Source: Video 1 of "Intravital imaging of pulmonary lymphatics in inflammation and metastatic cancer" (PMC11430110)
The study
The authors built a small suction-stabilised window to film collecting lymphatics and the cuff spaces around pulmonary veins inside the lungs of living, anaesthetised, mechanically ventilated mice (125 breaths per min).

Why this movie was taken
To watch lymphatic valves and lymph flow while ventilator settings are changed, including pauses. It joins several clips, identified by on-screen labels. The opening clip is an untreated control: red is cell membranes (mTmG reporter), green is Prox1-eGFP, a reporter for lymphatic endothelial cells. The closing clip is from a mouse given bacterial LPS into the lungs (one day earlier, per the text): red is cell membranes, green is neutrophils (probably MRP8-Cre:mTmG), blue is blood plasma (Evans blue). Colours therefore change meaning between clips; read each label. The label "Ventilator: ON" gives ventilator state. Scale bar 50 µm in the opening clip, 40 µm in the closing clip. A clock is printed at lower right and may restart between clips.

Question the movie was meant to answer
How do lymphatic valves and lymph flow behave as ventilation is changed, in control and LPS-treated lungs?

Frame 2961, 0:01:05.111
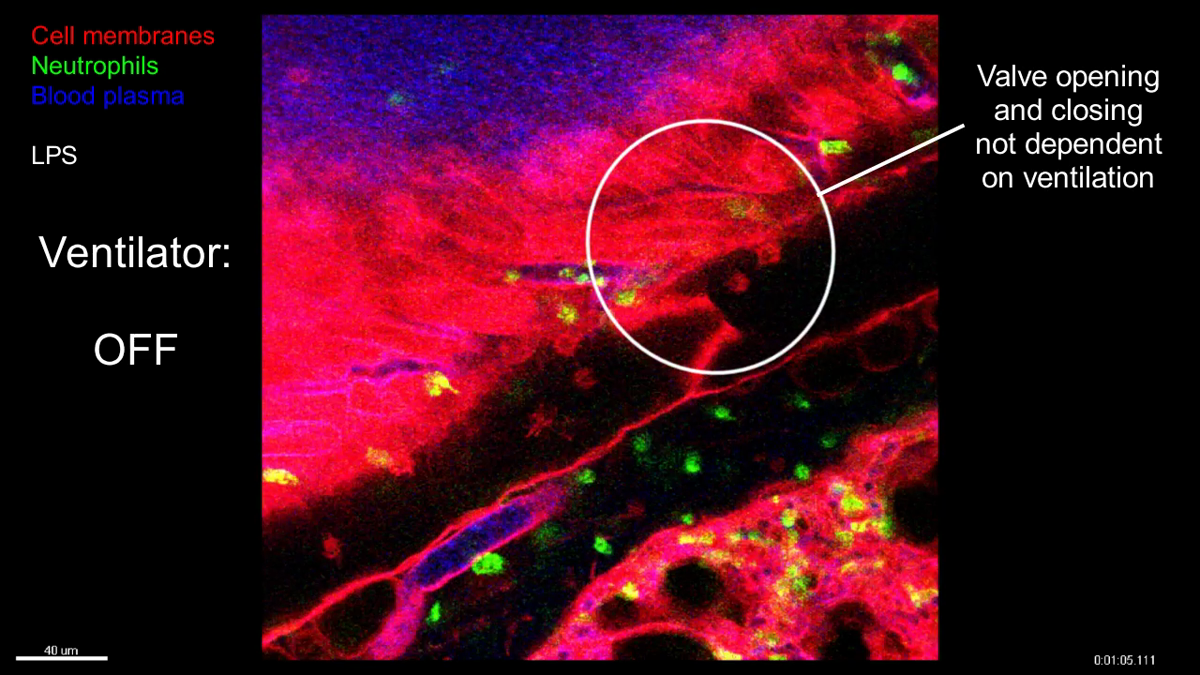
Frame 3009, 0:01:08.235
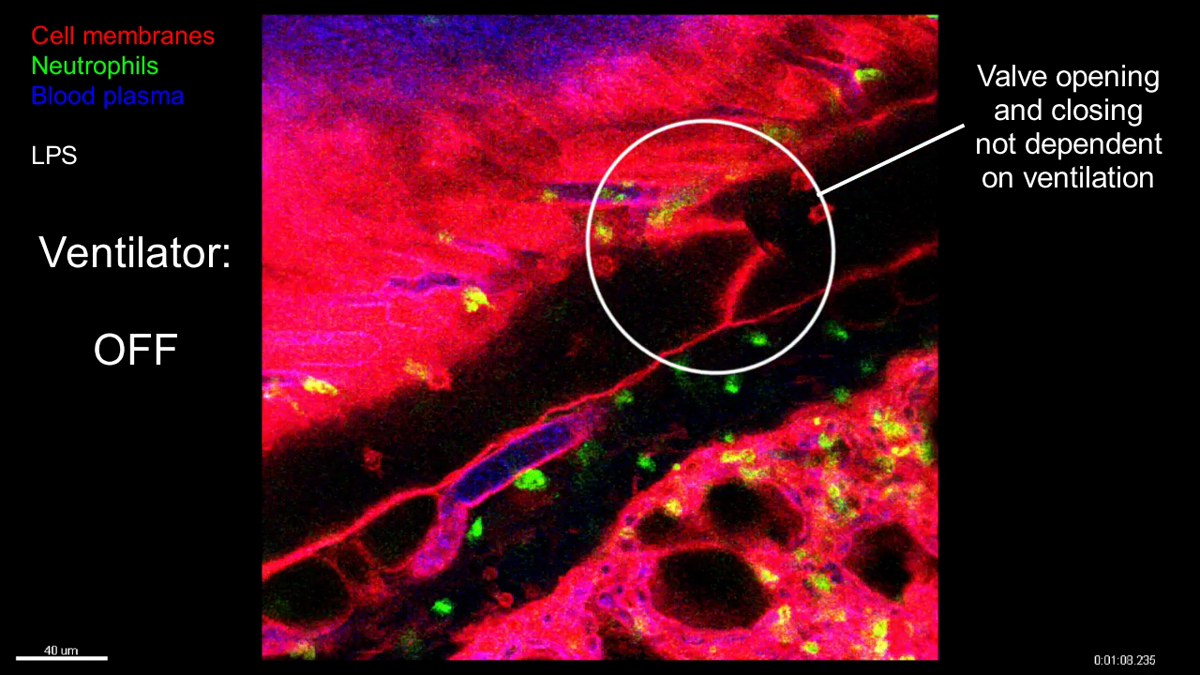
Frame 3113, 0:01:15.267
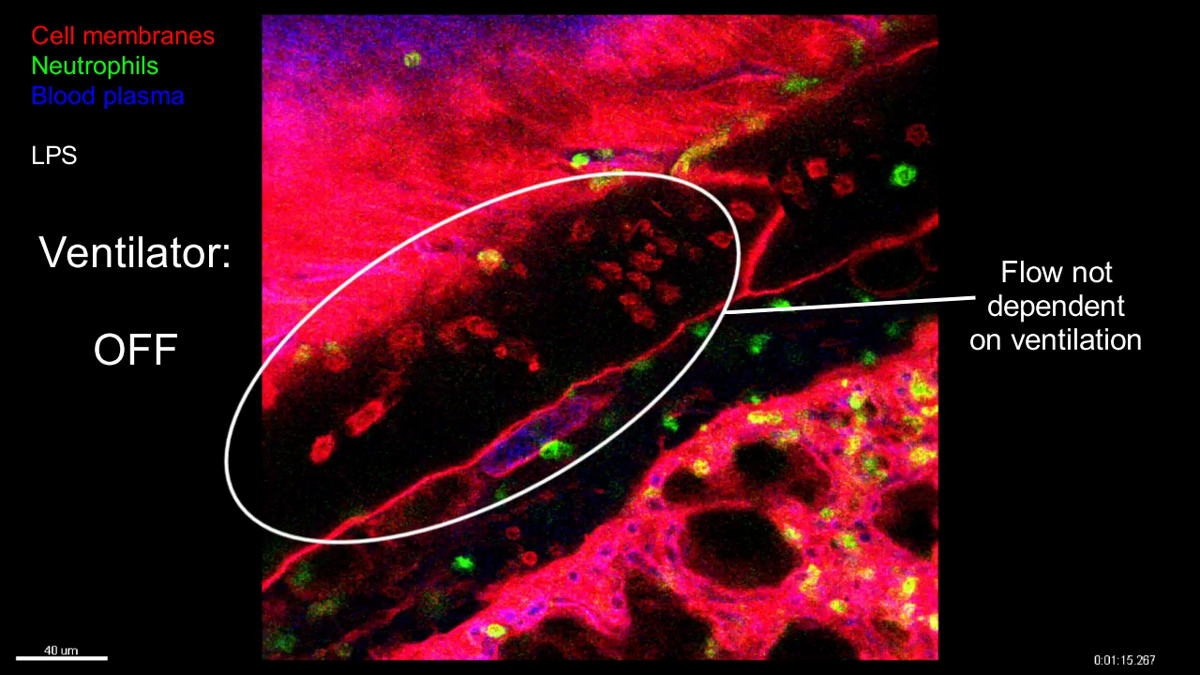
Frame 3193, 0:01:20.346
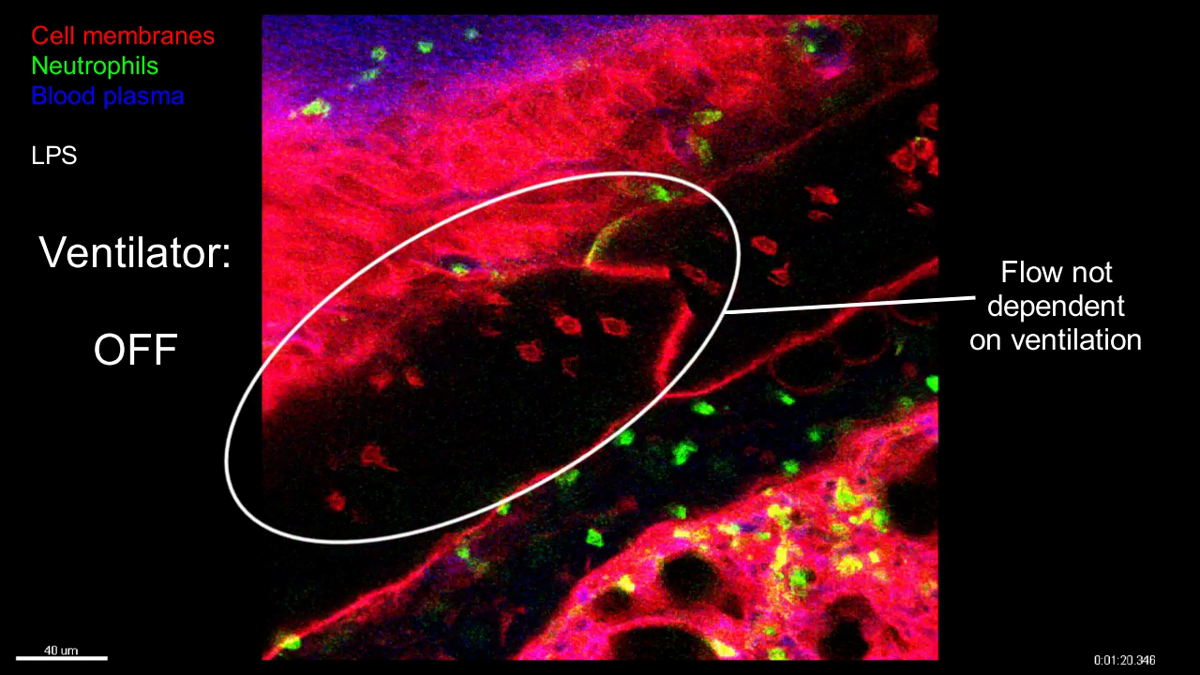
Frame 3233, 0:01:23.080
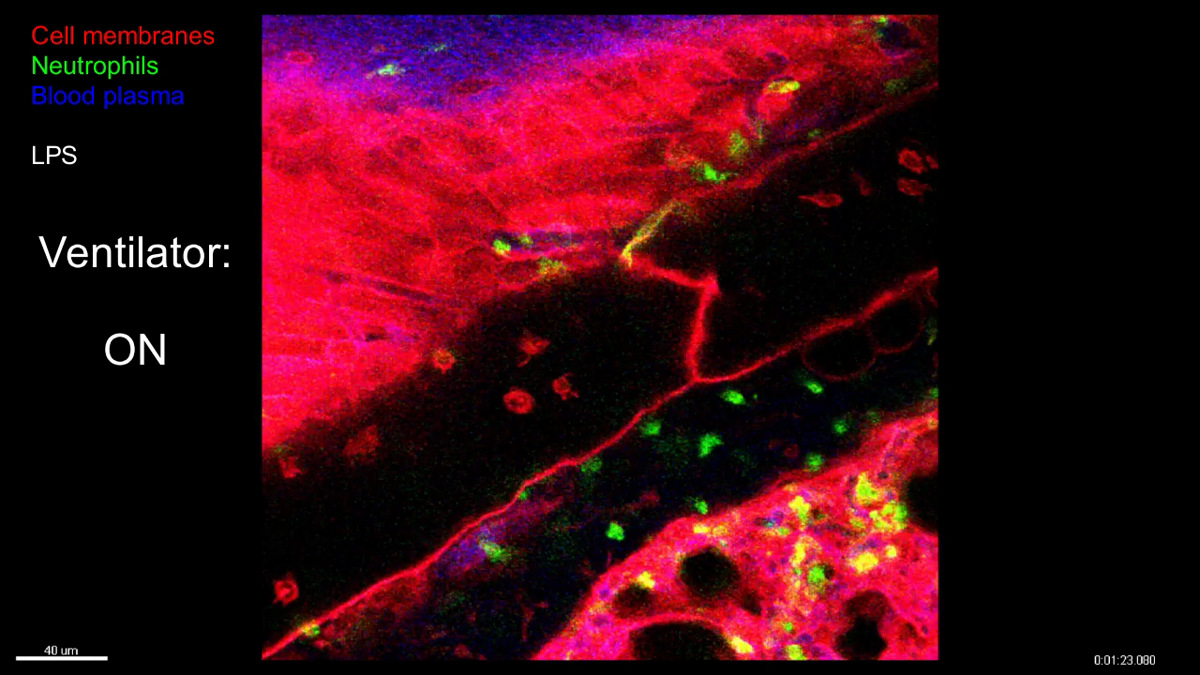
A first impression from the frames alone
Lymph flow during the pause may come as very brief, fast jets, recorded inside single scans. Seen: in frame 3147 luminal leukocytes in one horizontal band are thin slivers, while cells above the band, and some just below it, are round in the same view. Established: a laser scan reads rows at different times, so cells moving against or along the slow scan axis look flattened or stretched. Inference: flow surged only while that band was scanned. The band is roughly a tenth of the image height, so if one unaveraged scan fills the ~0.39 s between views, the surge lasted only some tens of milliseconds, and peak speed was probably well above the 100 µm/s or so estimated from view-to-view displacement. That is much shorter than a gasp or slow vessel contraction and closer to a cardiac pulse. The alveolar border lower in the same view looks pleated, which may record a tissue jolt in the same scan.

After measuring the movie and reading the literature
Brief regular jolts flick lung lymph cells
In one inflamed mouse lung filmed with the ventilator off, very short, regular jolts, possibly heartbeats, shake the tissue and squash the image of passing lymph cells inside single scans, and in three of the four jolts measured the cells seem to move faster than the tissue around them.

What is missing comes first. There is no ECG, the wall beside the cells could not be tracked, the beat period is not unique, and all of this comes from one animal. The cause is therefore inferred.

What is seen is clear. During the second LPS pause, lymph leukocytes in a horizontal band are squashed to a third or a quarter of their height while neighbours above and below are round. The reader's frame (decoded as 3145) shows it, as do 3103, 3169 and 3187, at different rows. A laser scan paints rows in sequence, so the band marks a moment. The lung moves at that moment: fixed tissue matches rest down to a certain row, then shifts 20-33 um and relaxes. Slivers make up 14 of 26 segments scanned during the tissue rise and about 7 of 168 at other times.

Does lymph outrun the tissue? Leaving out two detections outside the jolt, 10 of 14 slivers are squashed clearly more than tissue in the same rows, 1 ties and 3 are squashed less; all 3 are in 3169. So 3 of 4 jolts support real lymph motion and 1 opposes it, with tissue measured 100-400 px away. Speeds of a few mm/s are rough. Cells in 3127 look stretched, as if slipping back, but this is one frame judged by eye.

The jolts are regular over the last 7 s. A 0.3055 s cycle leaves a 0.10 residual, 0.1715 s leaves 0.11, and shuffled frames leave at least 0.45. Over a longer window the fit worsens and 0.249 s wins narrowly. Fig. 2G has spikes about 0.3 s apart, perhaps from another mouse. A heartbeat is likely, not shown. Large jolts are rare in the first LPS pause (3 of 41 frames) and absent in the control pause (0 of 24), and also occur with the ventilator on (13 of 17), so no link with inflammation is claimed.

The first reader was right about the scan effect and its brevity, wrong on scan time (about 0.13 s), and 'jets' overstates transport. The preprint plots spikes without discussing them in the text read; the journal version names cardiac motion. Browse et al., as reviewed in PMC12828174, saw to-and-fro thoracic duct lymph with aortic pulses in apnoeic dogs. What remains new is the site and the within-scan evidence. An ECG with fast line scans along the vessel would decide it.

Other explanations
1. Tissue motion with cells carried along: explains timing and pleated alveoli. Against: 10 of 14 slivers exceed tissue. For: 3 of 14 and jolt 3169 go the other way, 1 ties, and tissue was measured 100-400 px away. Likelihood 0.4.
2. Truly elongated cells: against, slivers concentrate in one phase and resting cells are round. Likelihood 0.02.
3. Gasp or spontaneous breath: too fast and regular. Likelihood 0.05.
4. Intrinsic lymphatic contraction: the rise takes tens of ms and the whole field moves; the paper notes these vessels typically lack muscle. Likelihood 0.03.
5. Splice, blending or averaging: clock advances evenly, outlines are single, red and green shift together in the lower field. Likelihood 0.03.
6. Stage or window vibration: not excluded without ECG; the control pause shows none, but that is another preparation. Likelihood 0.12.
Rivals 1 and 6 can both act, so these do not sum to one.

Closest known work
Nearest: PMC12828174 (opened), a thoracic duct review. It reports Browse et al. 1974: in anaesthetised dogs in apnoea, lymph moved forward and backward about equally with aortic pulsations. Same: pulsatile to-and-fro lymph without ventilation. Differs: thoracic duct, dog, healthy, pulse link stated.
PMC11837973 (opened): journal version of the source; names cardiac motion as a possible driver; no beat-by-beat measurement in the passages read.
PMC6610068 (not opened; abstract opening): corrects red-cell size and speed for scan motion.
PMC9775868 and PMC7763507 (not opened): reviews on external forces and lymph flow.
Left as new: only the site (a lung collector in an LPS mouse) and reading the jolt from distortion inside one scan.

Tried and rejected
First row-registration script returned nothing; a faster one worked. Left-strip registration beside the cells scored too low to use. On the right, rows under 300 are unreliable (dark lumen, annotation), which affects 3169. Frame correlation by lag gave no clear period. A single period, with or without linear drift, did not fit the longer window. The 0.39 s scan assumption was rejected: every sixth file frame is decoded. My earlier count of 13 of 16 was too generous: it included two slivers outside the jolt and one tie. The automatic detector merges or misses cells, and 3127 was not measured.

